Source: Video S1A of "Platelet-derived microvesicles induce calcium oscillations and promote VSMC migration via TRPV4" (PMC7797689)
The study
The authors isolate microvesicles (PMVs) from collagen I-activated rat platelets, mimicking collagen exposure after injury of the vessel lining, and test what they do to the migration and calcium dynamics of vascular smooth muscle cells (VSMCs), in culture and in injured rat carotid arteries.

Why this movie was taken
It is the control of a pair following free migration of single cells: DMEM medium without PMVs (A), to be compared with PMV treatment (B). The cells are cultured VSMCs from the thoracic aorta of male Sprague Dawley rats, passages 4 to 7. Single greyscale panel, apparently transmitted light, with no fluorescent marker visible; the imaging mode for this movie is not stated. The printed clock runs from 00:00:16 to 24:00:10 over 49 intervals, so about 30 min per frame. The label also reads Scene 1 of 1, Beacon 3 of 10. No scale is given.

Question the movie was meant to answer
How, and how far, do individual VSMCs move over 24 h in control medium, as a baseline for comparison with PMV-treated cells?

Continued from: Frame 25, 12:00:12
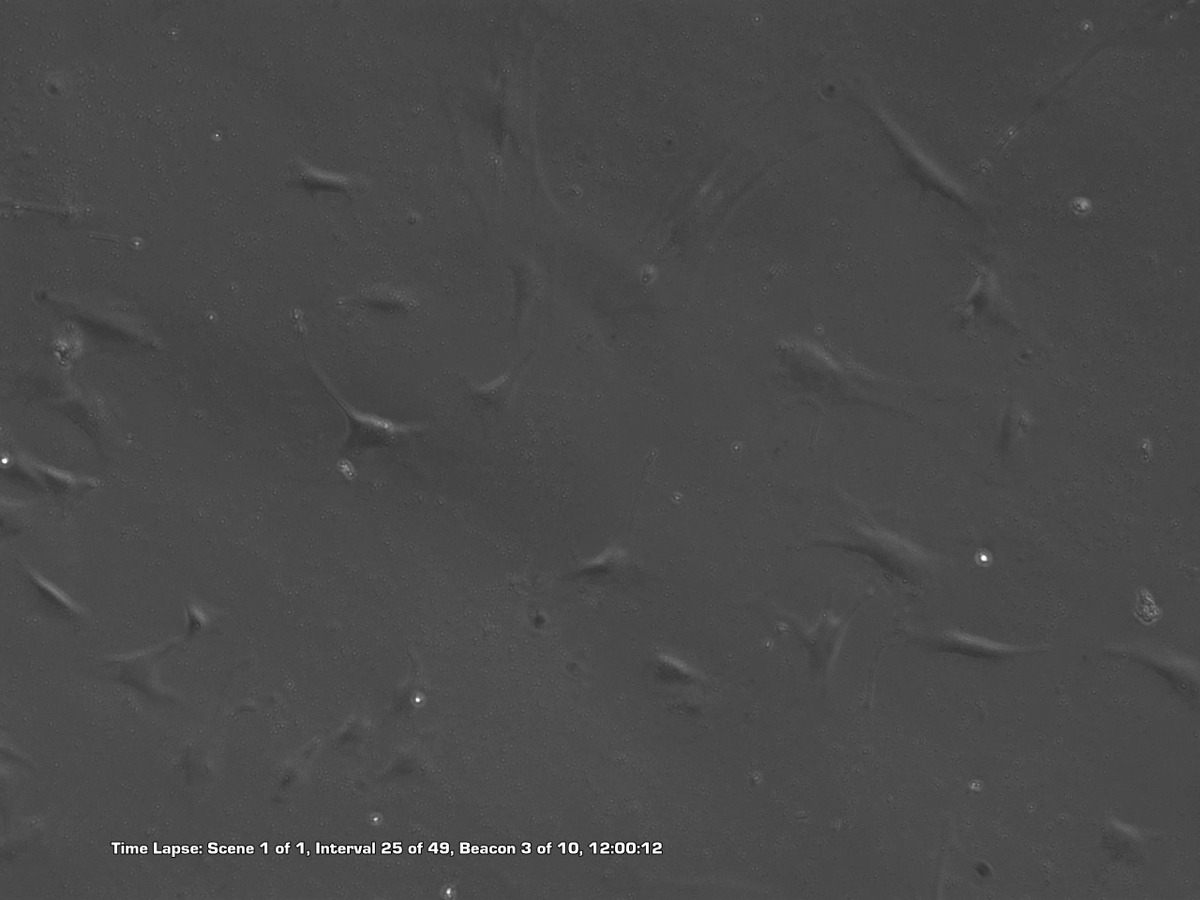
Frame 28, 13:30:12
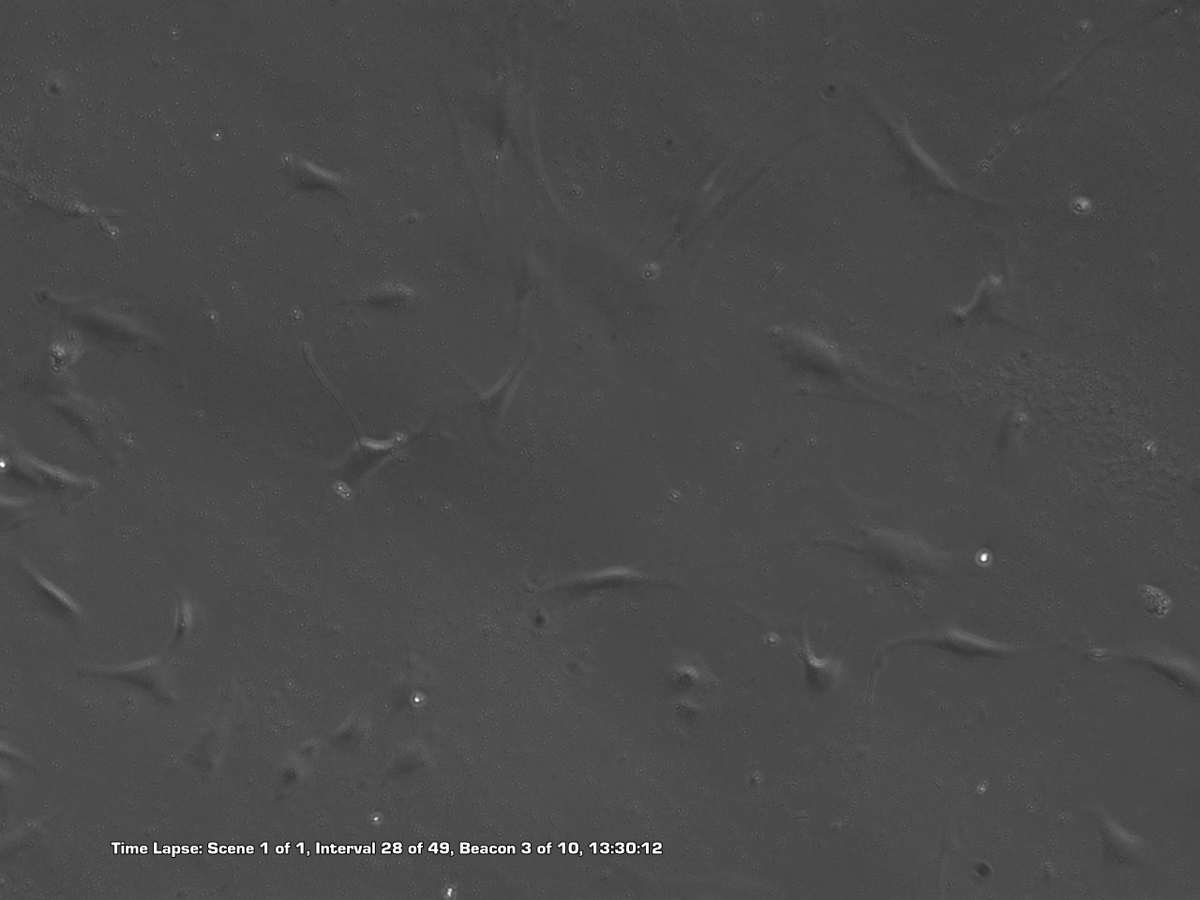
The VSMCs are still trading one attachment axis for another, and new material has gathered beside some of them. At right, between 12:30 and 13:00, a carpet of fine granules appeared next to the angular cell; within the hour the granules there were more than twice as dense, over an area larger than several cells. It is too broad to be one cell's residue; it could be settled particles held in a film of matrix, or a thin unseen sheet of cytoplasm.

The mid-field cell that lost its tail by 11:00 roughly doubled its length: its left process lengthened first, then its right end drew out by 13:30. Its body hardly moved, suggesting that adhesions at both ends now oppose each other, without a clear front.

The long centre-left cell finally let go. Its tail tip separated from the old anchor and shortened, while its body shifted slightly away and extended thin processes, one toward the crescent cell, which itself became forked with a new downward process.

At lower right, a forked cell gathered into a thick body with one thin process, probably by contraction after its adhesions released. The separated far-right pair has met again tip to tip, so contact between these cells is repeatable.

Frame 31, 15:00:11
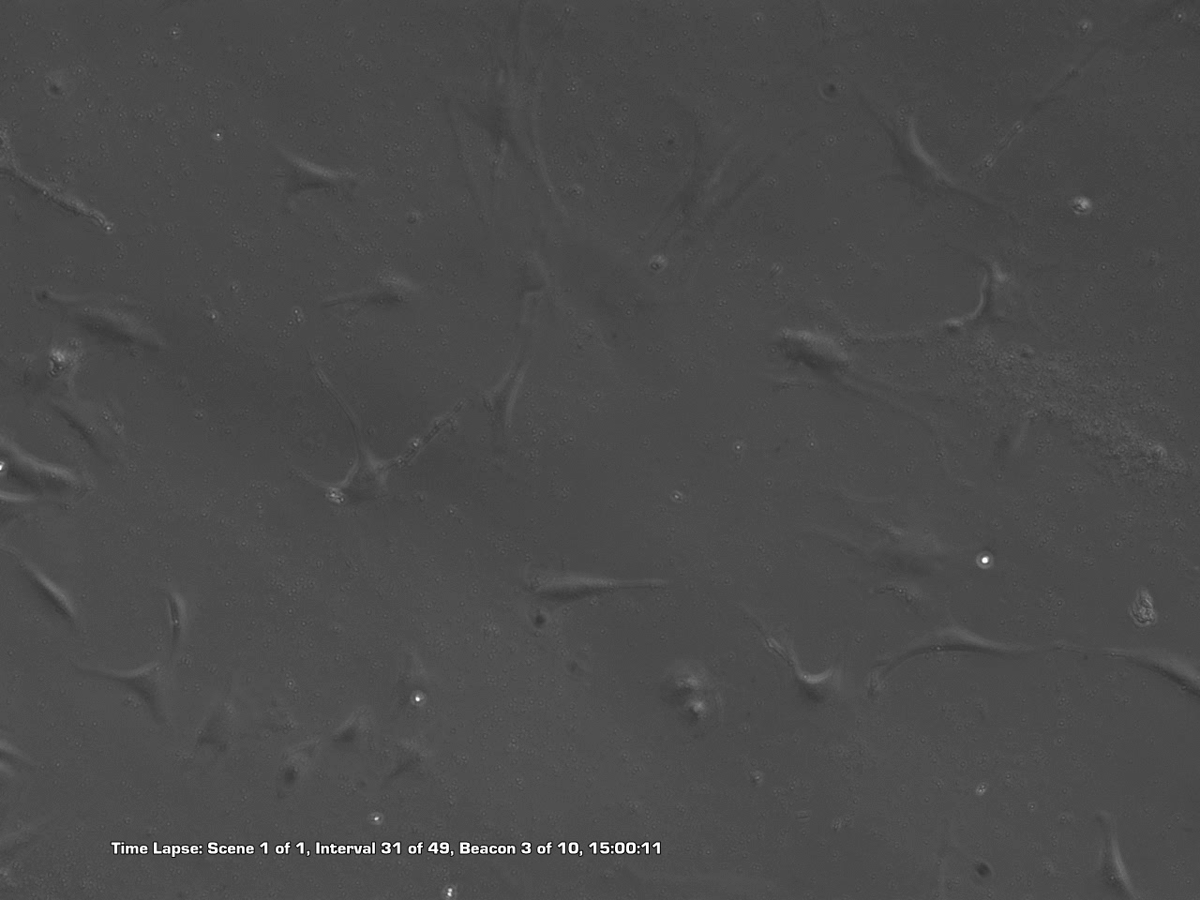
The mid-field VSMC has broken its symmetry: its body slid toward the left end, which broadened, while the opposite process thinned into a slightly shortened tail. The balanced stretch seen at 13:30 was therefore temporary. Probably the left adhesions now bear the myosin II pull better, making that end the front, but the shift is only about a third of a cell length.

Other cells put their effort into reaching. The long centre-left cell's process neared or met the forked crescent cell by 14:00 and later looked beaded, as its body flattened. At right, a thin process appeared by 14:30 and now links the angular cell to its oval neighbour; which cell built it is unclear. The granular carpet beside this angular cell grew denser still and drew together into a broad strip whose upper end points at it, as if the cell were pulling on whatever holds the granules. The thick lower-right cell redirected its process up and left, past a refractile body.

The bottom-right corner cell compacted, then re-extended as a spindle by 15:00, its body now at the lower border. The far-right pair stayed joined throughout, so this contact is lasting longer than a brief touch.

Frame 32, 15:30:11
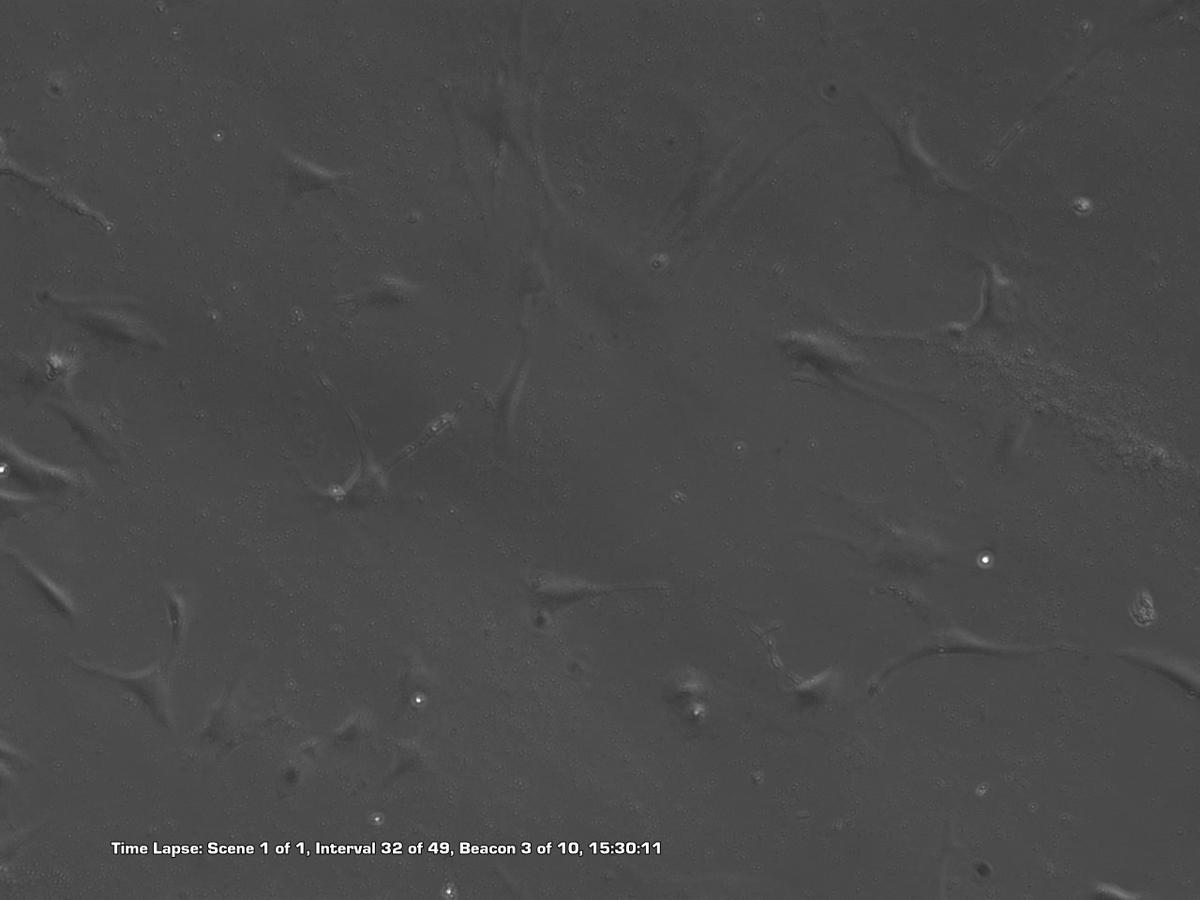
The VSMCs mainly let go over this half hour, withdrawing or thinning processes while most bodies stayed put. The long centre-left cell shows it best: the beaded process toward its forked neighbour has thinned to a strand near the body, with thicker, refractile material gathered near the far end. The neighbour's side prong has shortened to a stub, leaving it close to a single spindle axis. Their contact is therefore failing, probably as tip adhesions yield to myosin II tension, though a few fine strands may still bridge them. The long cell's body has narrowed too.

At lower right, the thick cell's redirected process has become thin and beaded, so that reach is not becoming a front. The upper-right arched cell's lower tail thinned, its thick part shortening. The bottom-right corner cell is leaving the field: its trailing upper process is gone and only the edge of its body remains at the lower border, so this is travel out of view rather than a failed extension.

Below the middle of the field, the cell broadened further at its left end but kept its tail and barely advanced. The far-right pair remains joined.

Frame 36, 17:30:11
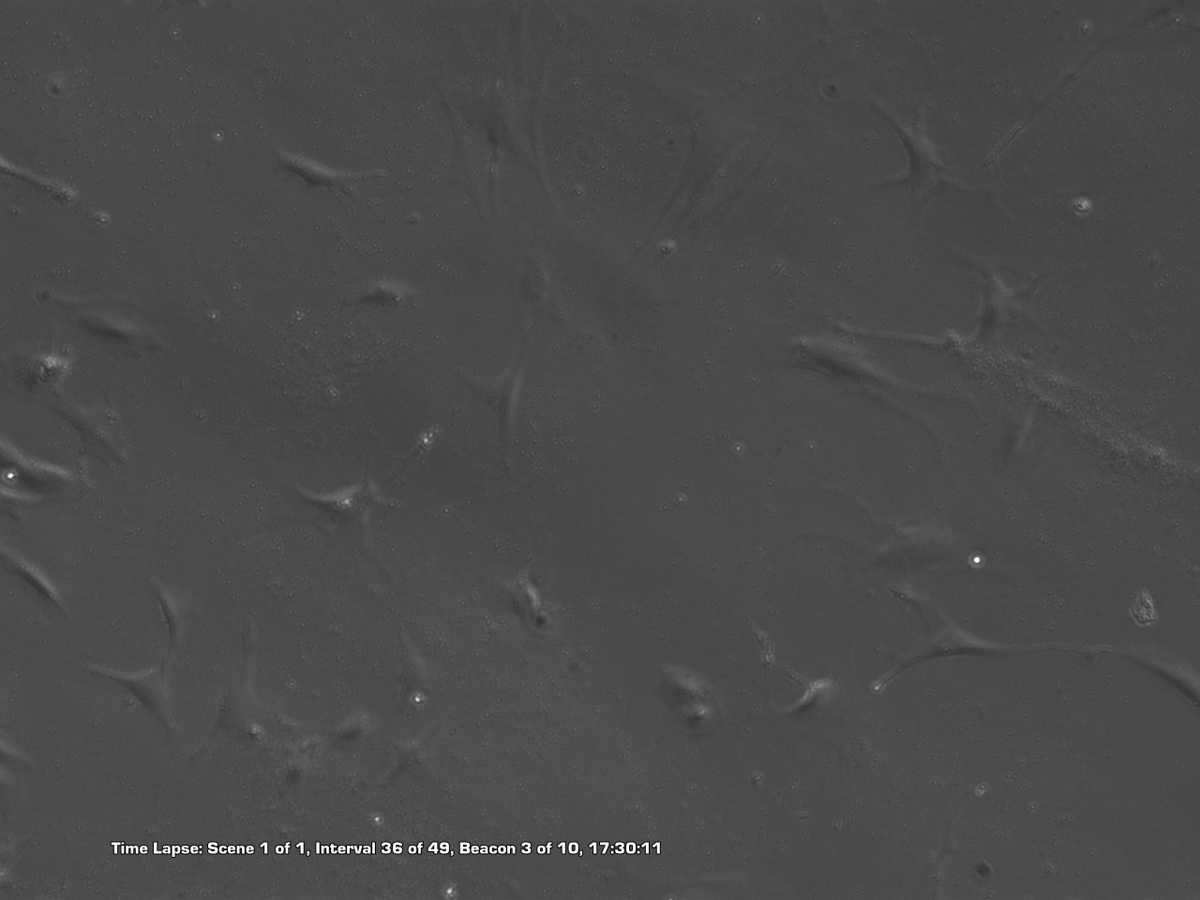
The VSMCs keep exchanging old anchors for new ones. The long centre-left cell lost its upper process step by step through 17:00, while a thin new process grew from the opposite side and its left end flattened. Its body hardly moved after the first shift, so this is mainly a change of axis. Around the vanishing process a patch of fine granules appeared within half an hour, by 16:00, and more than doubled in density by 17:30. It is far broader than the process, so it is probably not just what the cell left behind. The material on the old bridge rounded into a tethered bead, probably cytoplasm left when the process failed. The former crescent cell regrew its side prong.

The cell below the middle of the field shed its tail by 16:00, within one half hour, as if the last rear adhesions gave way. Its body carried on left by about a quarter of a spindle length, then compacted and drew out along a steeper axis, so its shift briefly outlasted the polarity seen at 15:00.

The upper-right arched cell became star-shaped, probing several directions. A lower-left cell extended a long upward process. The far-right pair remains joined, now for about four hours.

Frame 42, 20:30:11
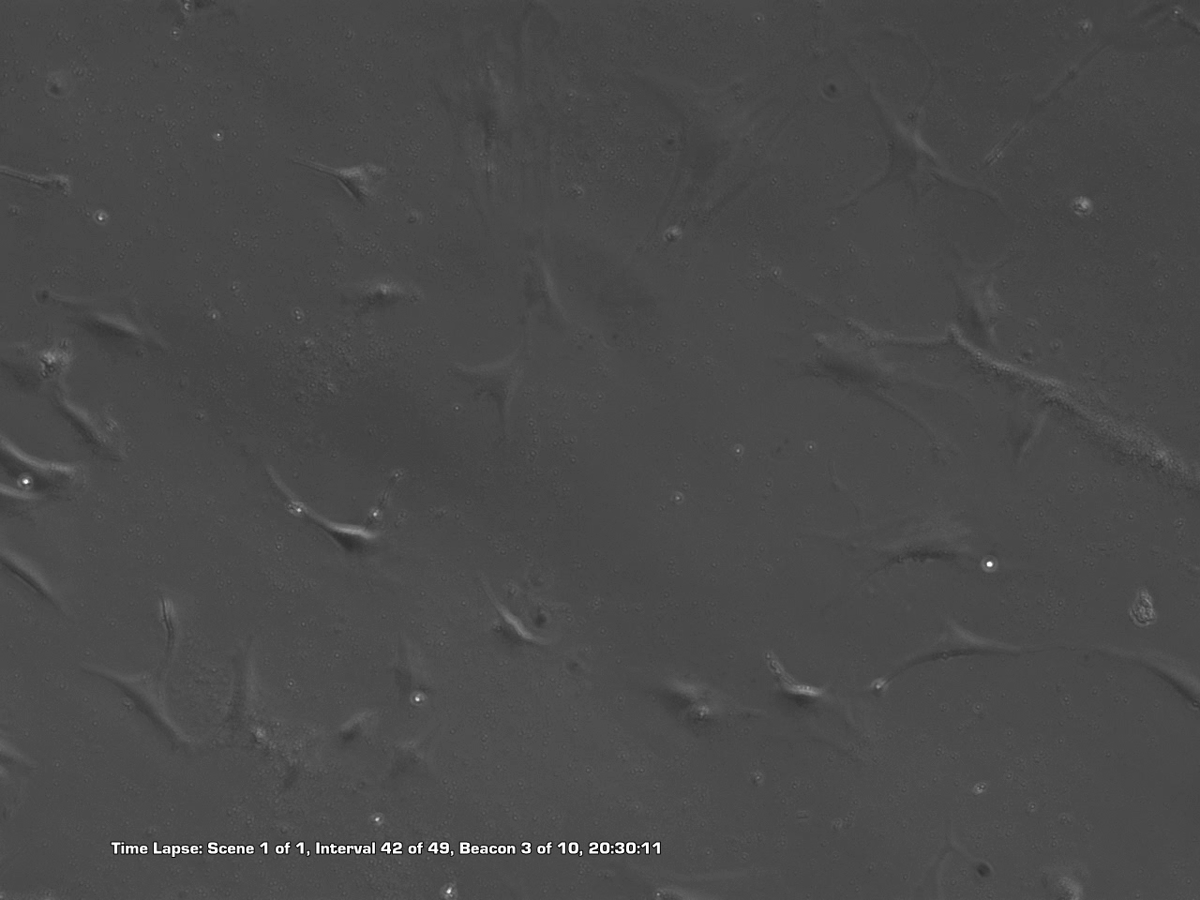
The VSMCs are turning some of their axis changes into short advances, still less than a cell length. In the long centre-left cell, the tethered bead closed up within half an hour. The bead was therefore probably still tied to the cell by a tensed strand. The thin lower process then shortened and thickened into a blunt, curved end between 18:30 and 19:30. The body shifted that way as an arch, leaving a tapering tail and refractile granules behind. Here a process became a front, probably because its adhesions bore the myosin II pull.

The short upper-left spindle gathered its body at its right end, with a thin tail opposite. The compact cell below centre advanced about a quarter of a spindle length and re-spread as a slim spindle, leaving granular residue beside it.

At right, the upper end of the granular strip narrowed by more than half into a cord ending at the angular cell. Cells are known to assemble fibronectin fibrils by traction (PMC2585069), so the cells may be drawing a granule-laden matrix film together, though a contracting sheet of cytoplasm would look alike. Granules also gathered beside the forked lower-left cell by 20:00. The far-right pair's bridge fell below visibility at 19:00–19:30 as the right partner's tip drew back, but a faint thread spans the gap again at 20:30; whether the contact truly broke is unclear.

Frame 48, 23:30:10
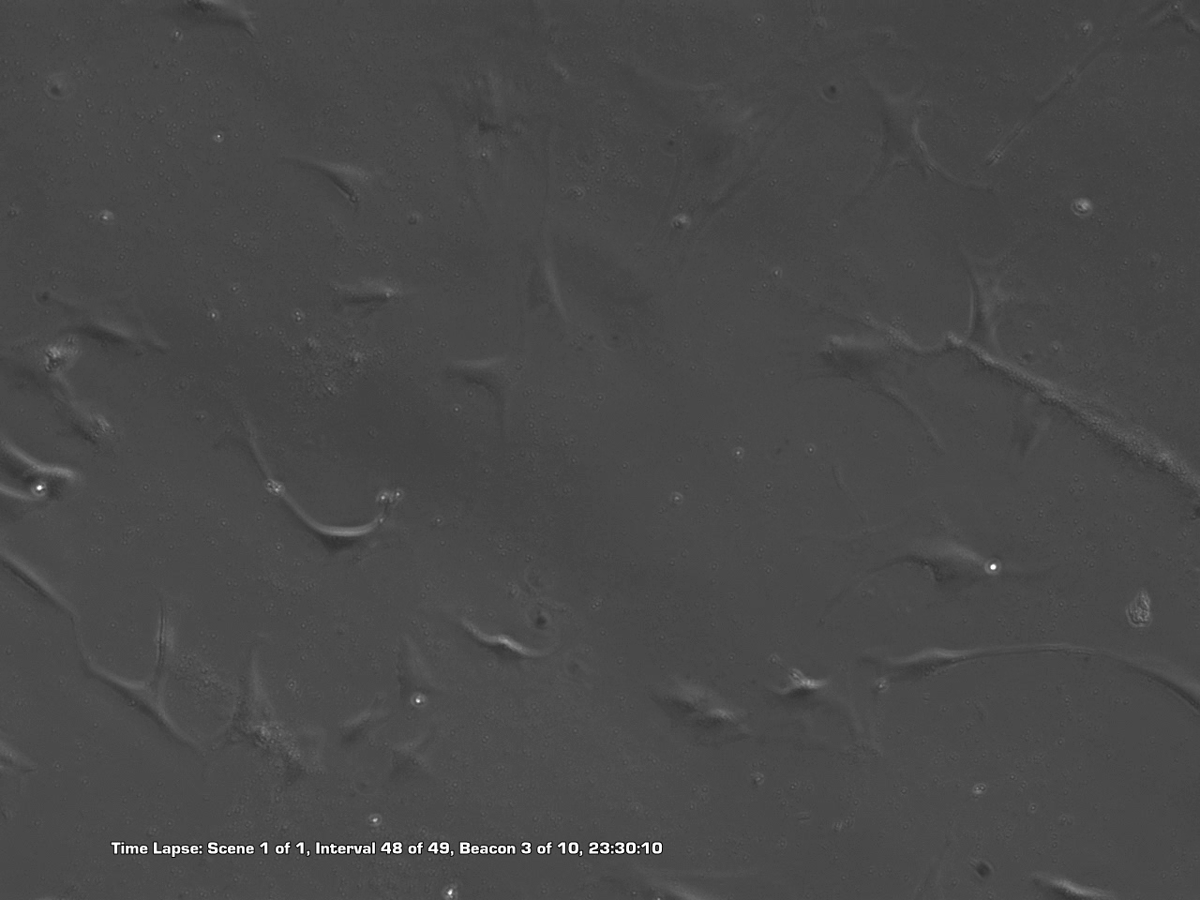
The VSMCs again put their effort into rebuilding axes, with bodies moving little. The centre-left cell had begun to advance right-end first, but it raised its right end to the refractile granules by about 21:30 while its left arm lengthened. It is now an arch with a long left arm and a short right one, its body almost in place, as expected if adhesions at both ends share the myosin II pull. Its front did not persist.

The slim spindle below centre lost its upper process by 21:00, buckled into a compact body, then drew out again along a flatter axis.

The far-right pair's faint bridge thickened into a continuous cord while the left partner's body flattened, so the contact has recovered; cytoplasm probably refilled a thinned process or a new one re-joined the tips.

At lower left, the forked cell sent out a thin process that met the tip of the left-border cell between 23:00 and 23:30. The thick lower-right cell withdrew its upper process and compacted, and the oval cell above it gathered toward its right end, leaving a curved tail.

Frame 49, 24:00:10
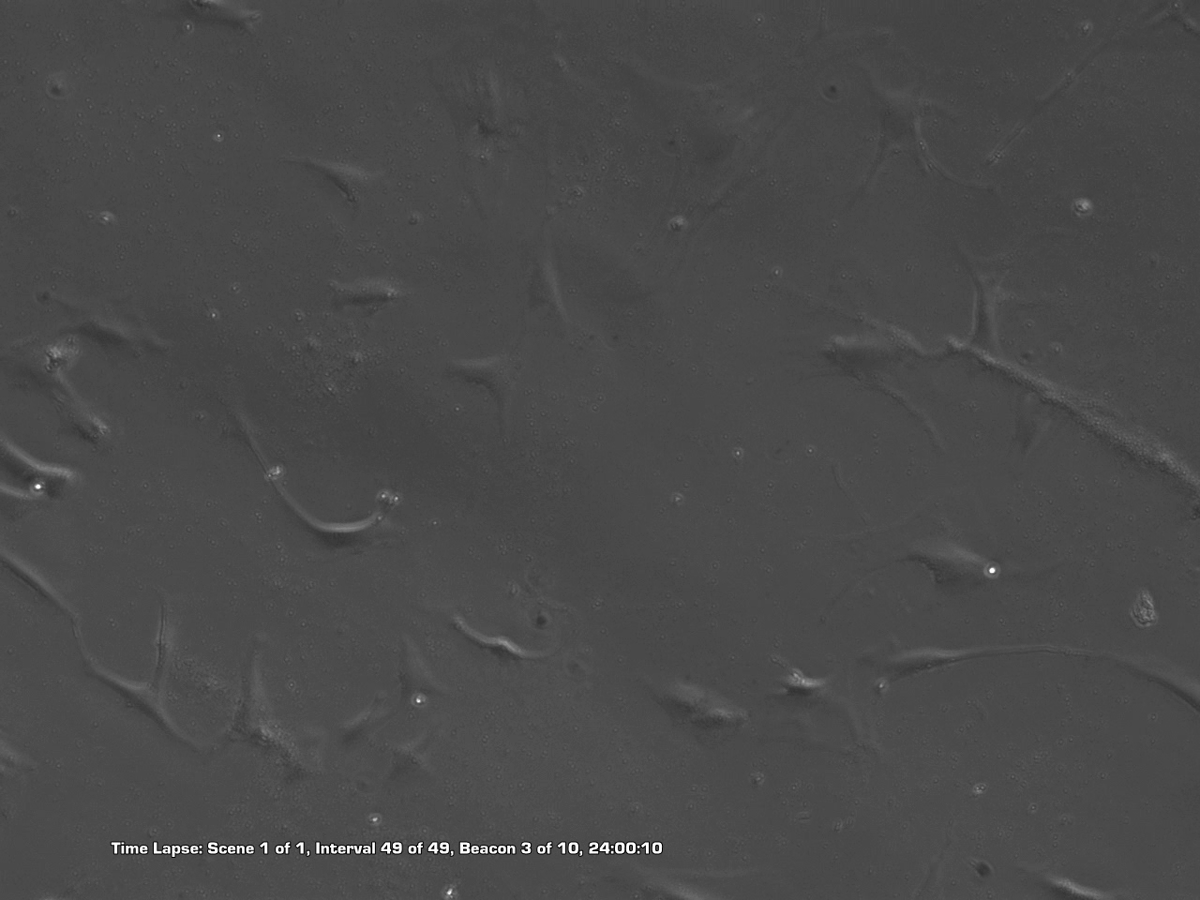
The VSMCs hold their positions over this last half hour, and the contacts survive: the far-right pair stays joined by its cord, and the forked lower-left cell's new bridge to the left-border cell has thickened. The centre-left arch keeps both arms and its body barely moves, which supports the idea that opposing adhesions balance its myosin II pull. Granular material on its left arm shifted away from the body by about its own width, carried by the arm or along its surface. The thin edge beneath the right end was already there, so it is not evidence of a new front. The slim cell below centre extended its left end slightly.

Across 24 h in control medium, the cells were active but rarely carried far. Protrusions, retractions and new axes recurred for hours, yet most followed cells shifted about a cell length or less. The exceptions were two cells that crawled out of the field and the mid-field cell, which ended about two spindle lengths away with little backtracking despite its turns. Probably, without a sustained directional cue, no end stays the front for long in most cells. This is the baseline; PMV effects cannot be judged here.

